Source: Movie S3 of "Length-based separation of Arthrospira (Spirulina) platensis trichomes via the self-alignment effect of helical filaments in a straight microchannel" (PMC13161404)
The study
The authors flow Arthrospira (Spirulina) platensis strain NIES-39, a cyanobacterium that forms helical multicellular filaments (trichomes) about 10 µm in diameter and roughly 100 to 600 µm long, through a straight PDMS microchannel (50 µm high, 200 µm wide in the main device) that opens into an expanding channel with five outlets. They ask whether the device can sort trichomes passively by length.

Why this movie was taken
It shows typical trichome behaviour in the outlet region, downstream of the straight channel. The outlets are named symmetrically: O1 (centre), two O2, and two O3 (outermost); they are not labelled in the frames. It is a single greyscale view from an inverted microscope with a high-speed camera; no fluorescent marker is described. Videos in the study were captured at 2900 frames per second with 2 µs exposure. The related still figure was recorded at 300 µL/min (Reynolds number 40), probably the setting here too, though this is not stated for the movie. No clock or scale bar is visible in the frames supplied.

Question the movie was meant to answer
How do individual trichomes travel through the outlet region, and which outlet does each one enter?

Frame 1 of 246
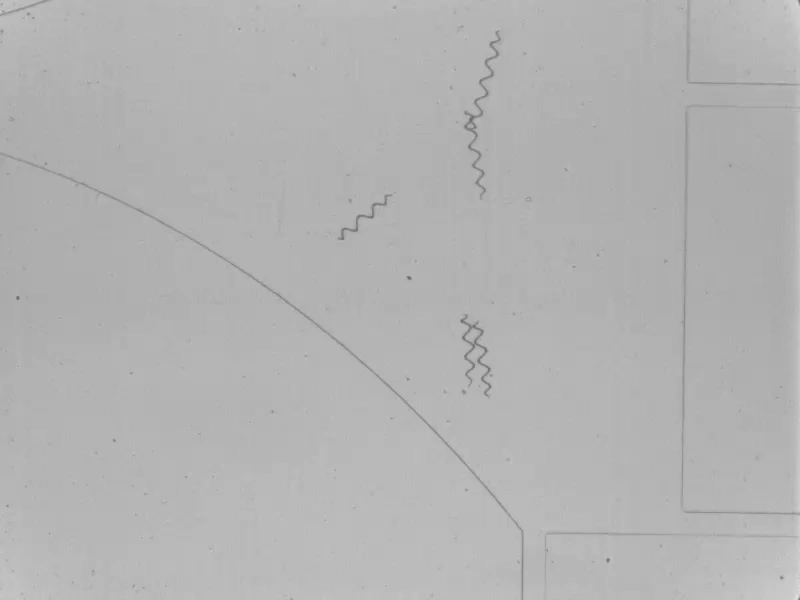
Arthrospira is a photosynthetic cyanobacterium whose cells stay joined end to end in a helical trichome. Trichomes elongate as cells divide along their length and multiply by breaking, so a culture holds a mixture of lengths. They can glide, but far too slowly to matter on a high-speed recording, so here they are passive, flexible coils carried by the medium. The experiment asks whether flow forces in the straight channel, upstream of this view, place long and short trichomes on different streamlines, which the expansion then spreads toward separate outlets. From the geometry, the gap between the two blocks is probably the central O1, the gap below the large block an O2, and the passage turning down beside the curved wall's end an O3.

All the trichomes are still in the expansion, with none in an outlet. Two lie almost in line, overlapping at their tips in front of O1, although a single tangled trichome is possible; a shorter one trails nearer the inlet, and two lie side by side further toward the wall. Their coils look intact, and most lie across the expected flow. Slowing, spreading flow probably turns them this way, because it compresses along the stream and stretches sideways, but one frame cannot show rotation.

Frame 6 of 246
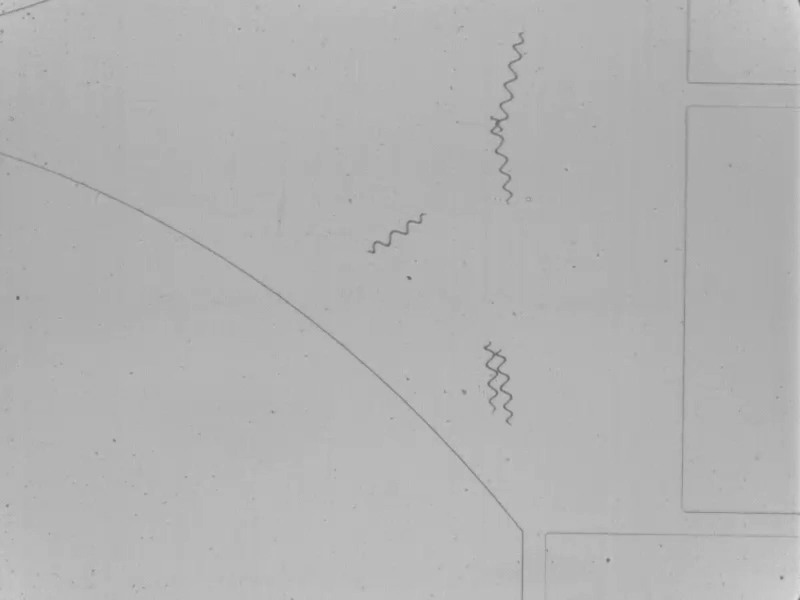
The trichomes are being carried apart by the spreading flow, and their direction depends on where they sit across the channel. The overlapping pair near the midline moves almost straight toward the outlets, the trailing trichome slants toward the curved wall, and the side-by-side pair moves outward about as fast as it moves forward. This steady fanning-out fits passive transport along diverging streamlines, in which the expansion magnifies differences in position set upstream.

The trailing trichome also turns slightly, its leading inner tip advancing a little faster than its outer tip. Faster flow nearer the midline could cause this. It tilts toward its direction of travel rather than further across it, so compression along the stream does not explain its present rotation. The other trichomes mostly keep their crosswise orientation, and both close pairings persist, so neighbours probably share nearly the same local flow. The coils remain intact, and no trichome has entered an outlet.

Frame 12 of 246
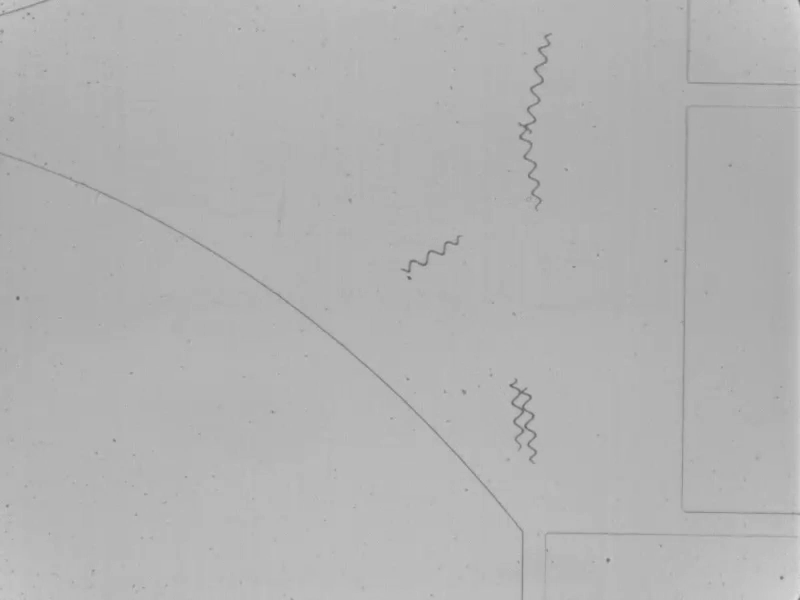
The spreading flow now carries the outer side-by-side trichomes outward faster than forward, probably because fluid ahead of the large block must divert around it toward the outlets on either side. They are heading toward the O2/O3 side while staying paired and crosswise, so they still seem to share one local flow. The trailing trichome advances faster than those ahead and closes on the midline pair, which fits flow slowing along the stream. It also keeps tilting slightly toward its direction of travel.

Of the two trichomes overlapping near the midline, one straddles the midline and drifts almost straight ahead, while its neighbour, lying to one side, shifts slightly outward. Their far tips move a little apart and the overlap appears to shrink, favouring two separate trichomes over one tangled one. Sideways stretching of the fluid probably draws them apart. The coils show no obvious stretching, and none has entered an outlet.

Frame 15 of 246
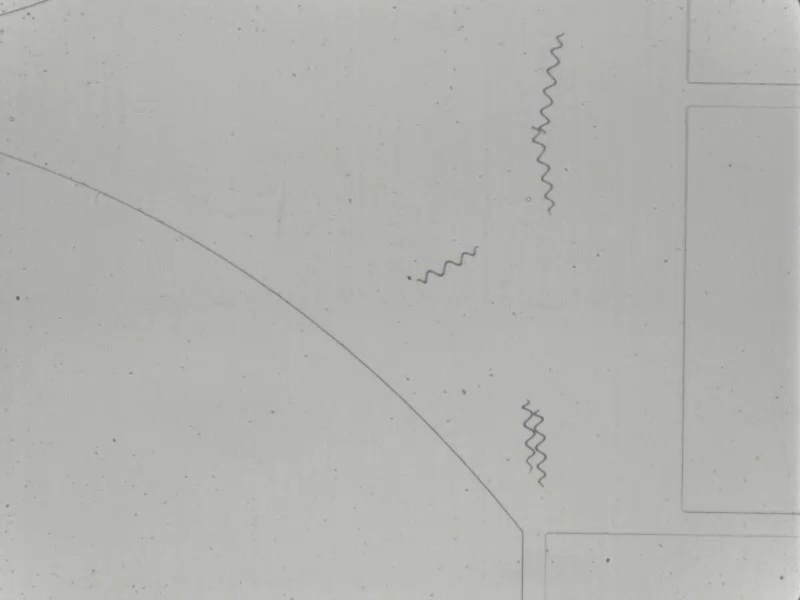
The flow is sorting the trichomes by speed as well as direction. The outer side-by-side trichomes now travel fastest, moving outward about twice as far as forward, while the midline pair is slowest and goes almost straight ahead. This probably reflects fluid being squeezed around the large block toward the O2 and O3 mouths, with slower flow where the stream has spread widest. The outer pair's leading tips are nearing the O3 entrance, but its slanting path could still carry it past toward O2.

The outer trichomes keep their spacing and crosswise orientation, so their neighbourly travel remains consistent with shared local flow. The trailing trichome still gains on the midline pair while slanting outward, but its earlier tilting has paused, suggesting that the turning effects acting on it are now nearly balanced. Near the midline, the outer neighbour drifts slightly outward, yet the two trichomes still overlap at their tips. None has entered an outlet.

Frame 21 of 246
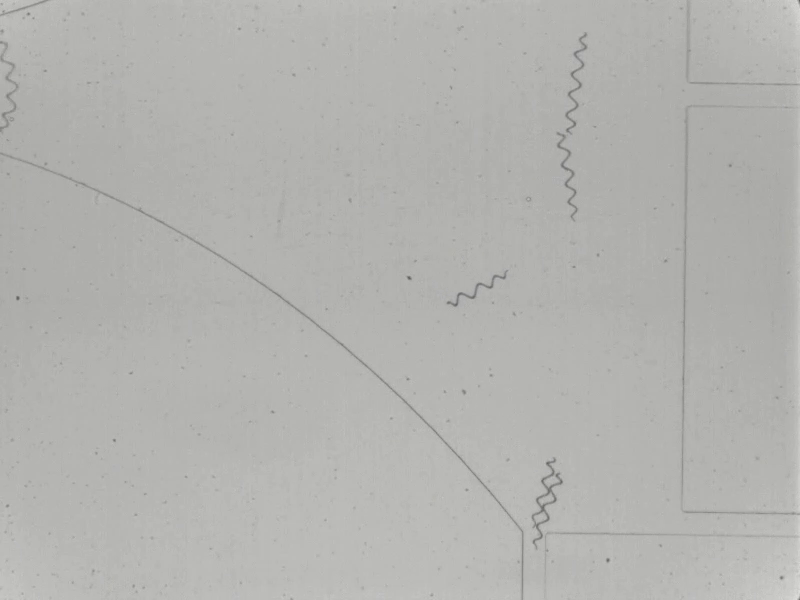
The outer pair is now being drawn into O3, the first outlet entry in the movie, which rules out the earlier possibility that it would slip past toward O2. The two trichomes speed up as they near the mouth, probably because fluid accelerates as it funnels into the narrow passage. Their trailing ends swing forward while their leading ends stop advancing and bend course into O3. Converging flow probably lines them up and presses them closer together, so coils much longer than the mouth is wide can enter tip first, with no visible breakage.

Near the midline, the neighbouring tips now barely overlap, strengthening the case for two trichomes being pulled apart by sideways stretching. The shortest, trailing trichome keeps its tilt and slants outward, its outlet still undecided. Another trichome, possibly with a partner, enters from the inlet side already crosswise, so at least some turning happens upstream of this view.

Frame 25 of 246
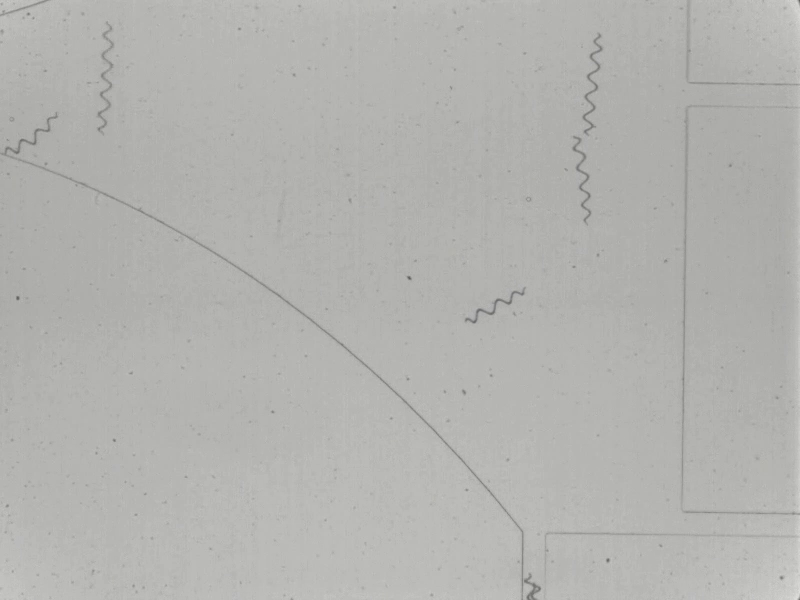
The outer pair is carried through the O3 mouth and almost out of view, completing the first sorting event. The two trichomes roughly double their speed on entering, then hold it inside the passage, as expected if fluid accelerates only while it funnels in. They enter closely aligned with the passage and show no visible breakage.

Near the midline, the two tips have parted, making two separate trichomes nearly certain. They still creep toward the dividing block, probably in fluid slowed by the expansion and the obstacle ahead. The short trailing trichome keeps its tilt, but its path now bends outward about as fast as forward, leaving its coil mostly across its travel.

The newcomer from the inlet side proves to be single, crosswise and several times faster than the midline trichomes. A shorter one follows close to the curved wall, slower and with its inner tip leading. Wall drag probably creates shear that tilts it, supporting that explanation for the earlier short trichome.

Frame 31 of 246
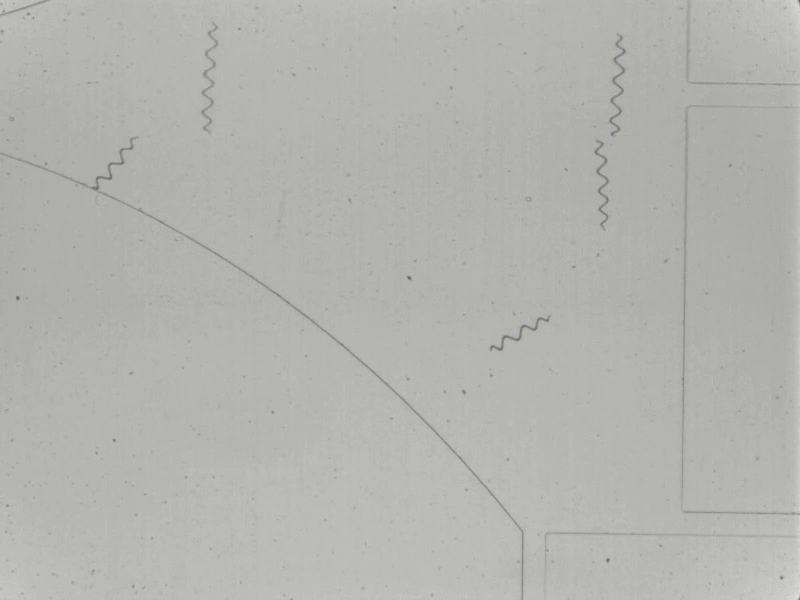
The slowing, spreading flow is turning the short trichome beside the curved wall more crosswise, the clearest change here. Its outer tip runs along the wall yet outpaces its inner tip, so the coil swings round by about 14 degrees without visible stretching. Wall drag can still account for the tilt it arrived with, but not for this rotation, because shear from a slow wall would hold the outer tip back; compression along the stream with sideways stretching fits better, perhaps aided by steering contact with the wall.

The crosswise newcomer loses speed as it advances along the midline, direct support for flow slowing through the expansion. It gains rapidly on the midline pair, which still creeps forward. Those two separate slightly more at their tips: one straddles the approach to O1, while its neighbour drifts slightly outward. The older short trichome keeps its tilt and now travels slightly more outward than forward, its outlet undecided. The first outer pair has left through O3, and no other trichome has entered an outlet.

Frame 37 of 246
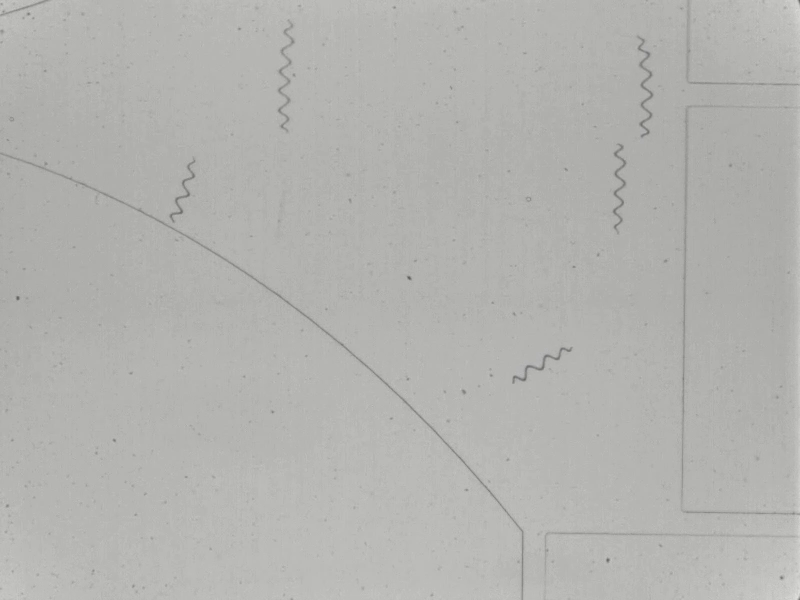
The flow in front of O1 is beginning to separate the two midline trichomes in speed. The one straddling O1's approach advances about half again as far as its neighbour facing the block, so their gap now grows mainly along the stream. Its outer tip has swung slightly ahead of its inner tip, tilting the coil a little past crosswise. Fluid is probably drawn into O1 while it is held back in front of the block.

The short trichome near the curved wall keeps turning toward crosswise without changing length. Its outer tip appears to come just clear of the wall while still outpacing the inner one, so contact is not needed for the later rotation and turning by the spreading flow is favoured.

The longer newcomer stays crosswise and closes on the midline pair. The older short trichome holds its tilt but drifts more clearly outward than forward, now favouring O2 or O3 over O1. No further trichome has entered an outlet.

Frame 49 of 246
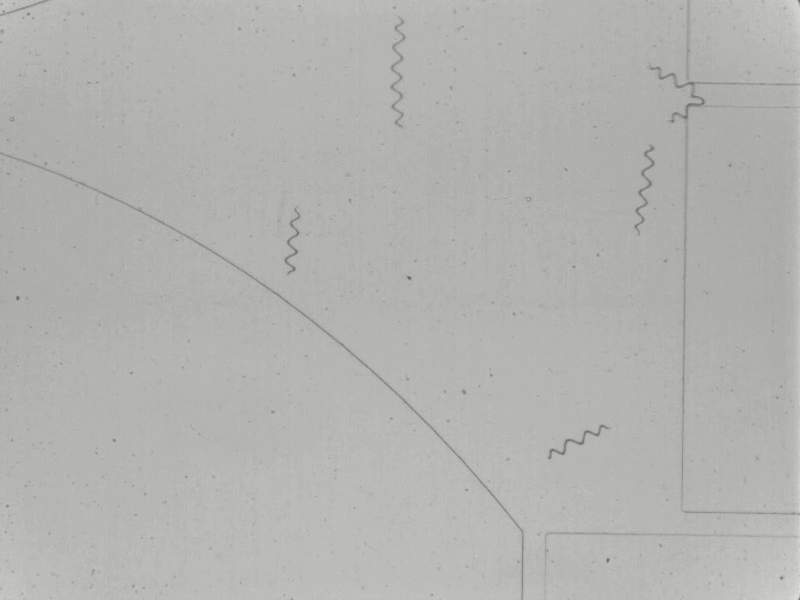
The trichome at O1 has met the dividing wall ends crosswise and folded into a hairpin, its bend drawn into the mouth while both arms remain outside. The fold forms quickly by mid-interval, then the bend barely advances, although its longer arm slowly swings. Flow into O1 probably pulled the middle forward while the block corners held back a coil about four times longer than the opening. Contact and arm drag could hold it there; the outer pair, by contrast, lined up with O3 and passed through. The coil bends sharply without visible breakage, showing the flexibility of its joined cells.

Its neighbour tips its inner end forward and stops drifting outward, suggesting that flow toward O1 is starting to draw it in, so its outlet is undecided. The older short trichome moves about twice as far outward as forward, toward O2 or O3. The short newcomer keeps turning crosswise well clear of the wall, strengthening the spreading-flow explanation. The longer newcomer still slows as it approaches the blocked-looking O1.

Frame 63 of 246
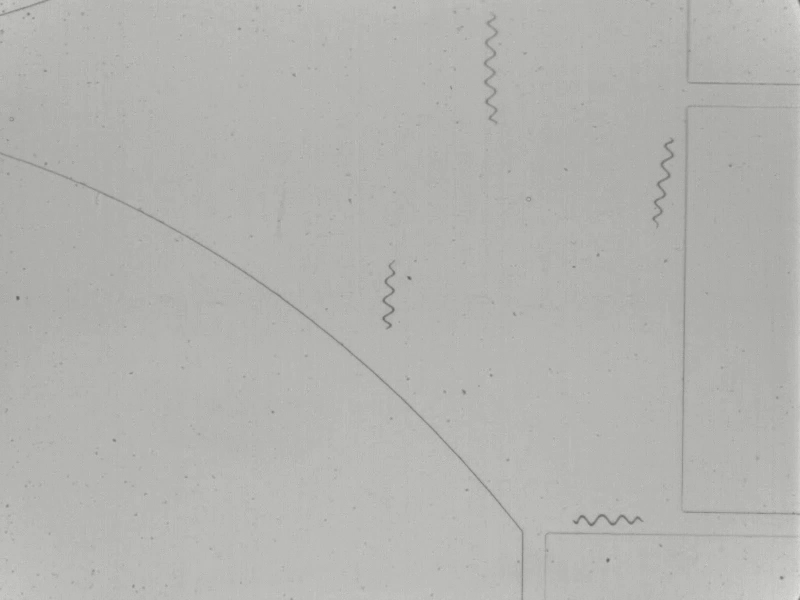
The folded midline trichome has gone through O1 as a crumpled bundle, so the block corners held it only briefly. Its outer arms swing inward past the corners, the whole trichome slips in, and it is then swept out of view about four times faster than it had approached. Suction toward the narrow outlet probably overcame the resistance to bending. The joined cells tolerate tight folding with no fragments visible, although the tangle could hide a break.

The older short trichome turns parallel to the O2 passage. Its inner tip swings outward faster than its other end, and its outward travel slows beside the dividing wall while it keeps drifting forward. Fluid probably splits there between O2 and O3; O2 is now favoured, but it has not entered.

The trichome facing the block creeps forward and slightly toward the midline, supporting a draw toward O1. The short newcomer is now almost fully crosswise and its turning has nearly stopped, as expected once it aligns with the sideways stretching.

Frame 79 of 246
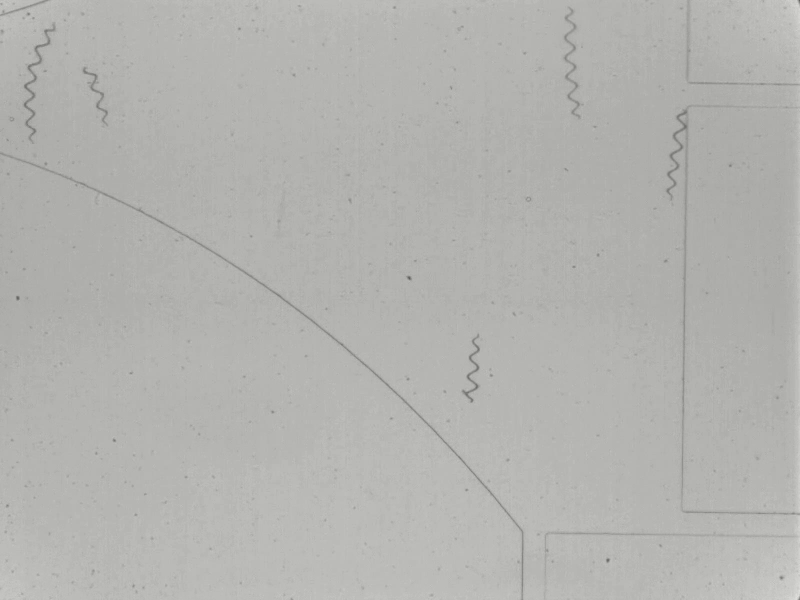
The narrowing O2 mouth draws in the older short trichome, confirming that outlet. It glides lengthwise beside the dividing wall, then moves several times faster before leaving the view, probably because fluid accelerates into the passage. Already aligned, it enters without folding, unlike the crosswise trichome that crumpled into O1.

The trichome facing the block now moves about twice as far toward the midline as forward, and it speeds up as its inner tip reaches the corner beside O1. This strongly supports a draw into O1, though it has not entered. Behind it, the longer newcomer slows slightly and stays nearly crosswise. The short newcomer holds its crosswise orientation while drifting outward almost as fast as forward, away from O1.

Two more trichomes arrive: a short one near the midline, about five times faster than the longer newcomer, and a long one that straddles the midline and spans most of the inlet. The long one enters bent, with its end in the opposite half well ahead, and is already straightening a frame later. It was probably bent in the narrow channel upstream, where a coil this long cannot lie straight across, and the widening flow then pulls it out.

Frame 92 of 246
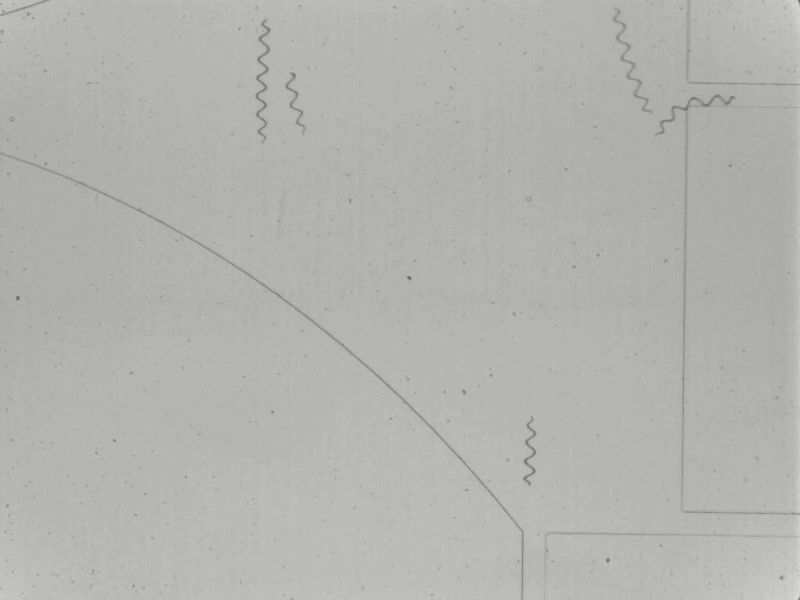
O1 now draws in the trichome beside the block's corner, confirming the suspected inward pull. Its inner tip slips in first and accelerates along the passage, while the coil bends round the corner and the trailing arm swings off the block face, still outside. It curves without hairpinning, unlike the earlier trichome, probably because only one end was pulled. Behind it, the longer newcomer tilts as its outer end, nearest the mouth, advances faster, so O1 is likely its outlet too.

The short newcomer moves about one and a half times as far outward as forward and quickens slightly toward O3. Lying crosswise now aligns it with that passage, favouring lengthwise entry.

The long arrival straightens and turns crosswise as its outer end catches up, without visible stretching, as compression along the slowing stream would predict. Its speed falls by roughly half as it gains on the short arrival, which slows ahead of it and keeps most of its tilt.

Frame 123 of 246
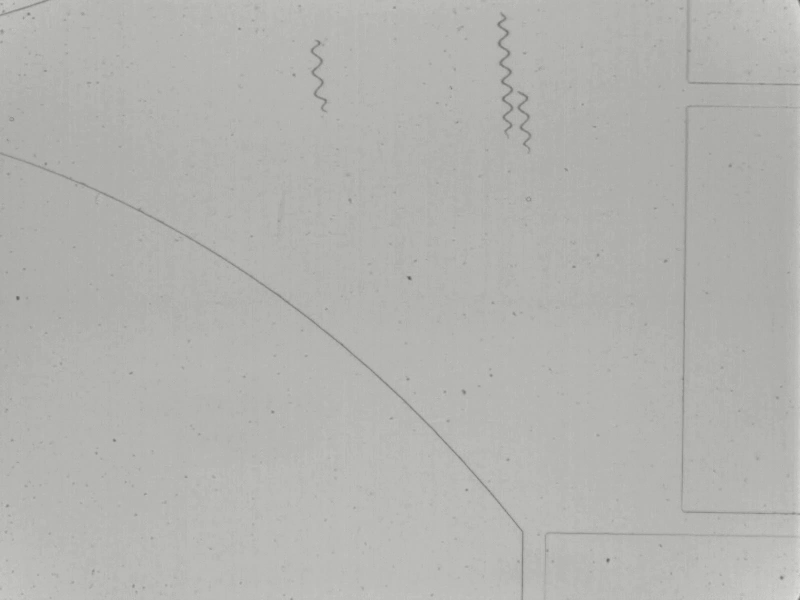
O1 and O3 each take in a trichome early in the interval, settling both open predictions. The trichome rounding the block corner clears O1, then the longer newcomer follows outer end first, curving into the mouth and straightening along the passage. The short newcomer enters O3 with its outer tip leading and its inner tip swinging forward. Neither hairpins, so entering by one end again appears gentler than being caught at the middle.

The remaining trichomes show slowing flow without much turning. The long arrival loses about half its speed while staying crosswise on the midline. It closes on the short arrival until their coils lie almost side by side, and the short one drifts slightly outward, becoming a little more crosswise. Sideways stretching probably causes both changes.

Another short trichome arrives near the midline and also slows sharply, holding its slight tilt. Its central path shows that shortness alone does not guarantee an outer position.

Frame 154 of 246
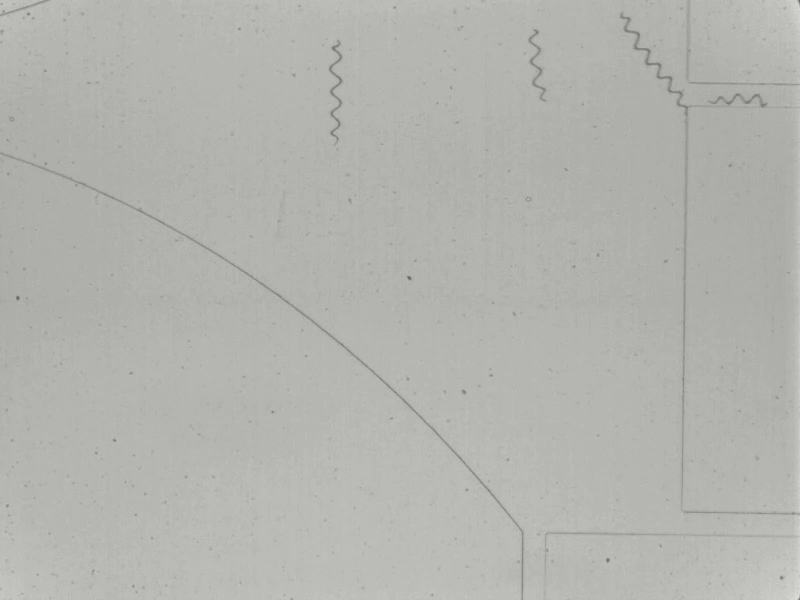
O1 now draws in the short trichome of the close pair, while the longer partner begins to follow. The two creep forward side by side until they near the mouth. Then the short coil's inner end pulls ahead and it bends where the long one's tip overlaps it, perhaps held there by contact, though they could lie at different depths. It then reaches the passage lengthwise and is swept along at more than six times its creeping speed, with no obvious stretching or breakage. The long trichome's nearer tip surges to the block corner while its far end advances only about a quarter as far, so it tilts sharply and will probably enter end first.

A short trichome has thus taken the central outlet, whereas an earlier short one entered O3, so length alone does not decide the route. The remaining short trichome keeps its tilt but slows and drifts slightly to the far side of the midline. A new, longer arrival enters fast, loses more than half its speed and becomes almost exactly crosswise, repeating the turning by spreading flow.

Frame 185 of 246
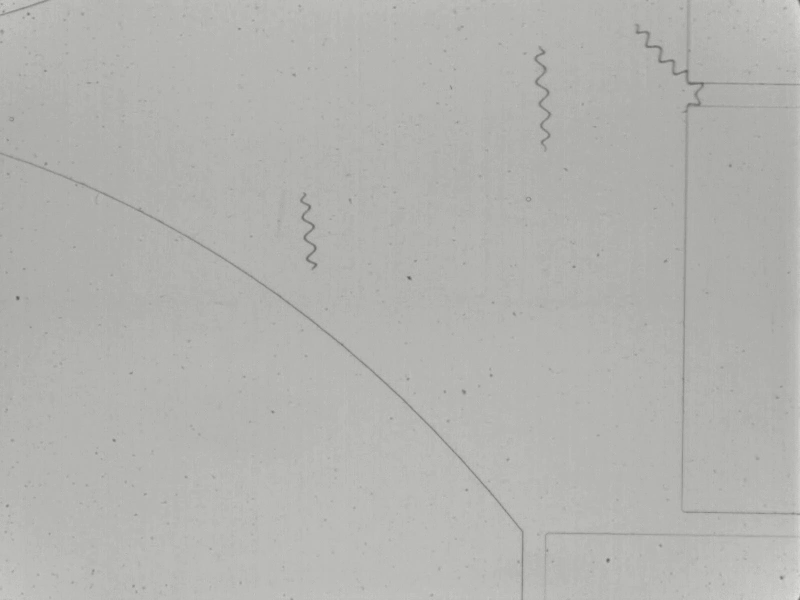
O1 catches the long trichome yet stays open to a short one. My end-first prediction was wrong: the long coil's tip hooks on the block corner while flow pulls the section behind it into the mouth, kinking it across the opening with its long arm still outside. It then stays almost still for most of the interval, probably held by contact at both corners. The remaining short trichome turns its near end toward O1, slides along that arm and shoots through lengthwise, perhaps passing at a different depth. Neither visibly breaks.

Upstream, another short trichome enters beside the curved wall, inner tip leading. Its outer tip overtakes as it slows, turning it through crosswise and slightly beyond after clearing the wall, so turning by the flow again needs no contact. It slants outward, outlet undecided. A second short trichome enters against the opposite wall, also inner tip leading, and turns crosswise as it leaves view, a mirror image that fits the same wall drag and spreading flow on both sides. The longer arrival slows toward O1, still nearly crosswise.

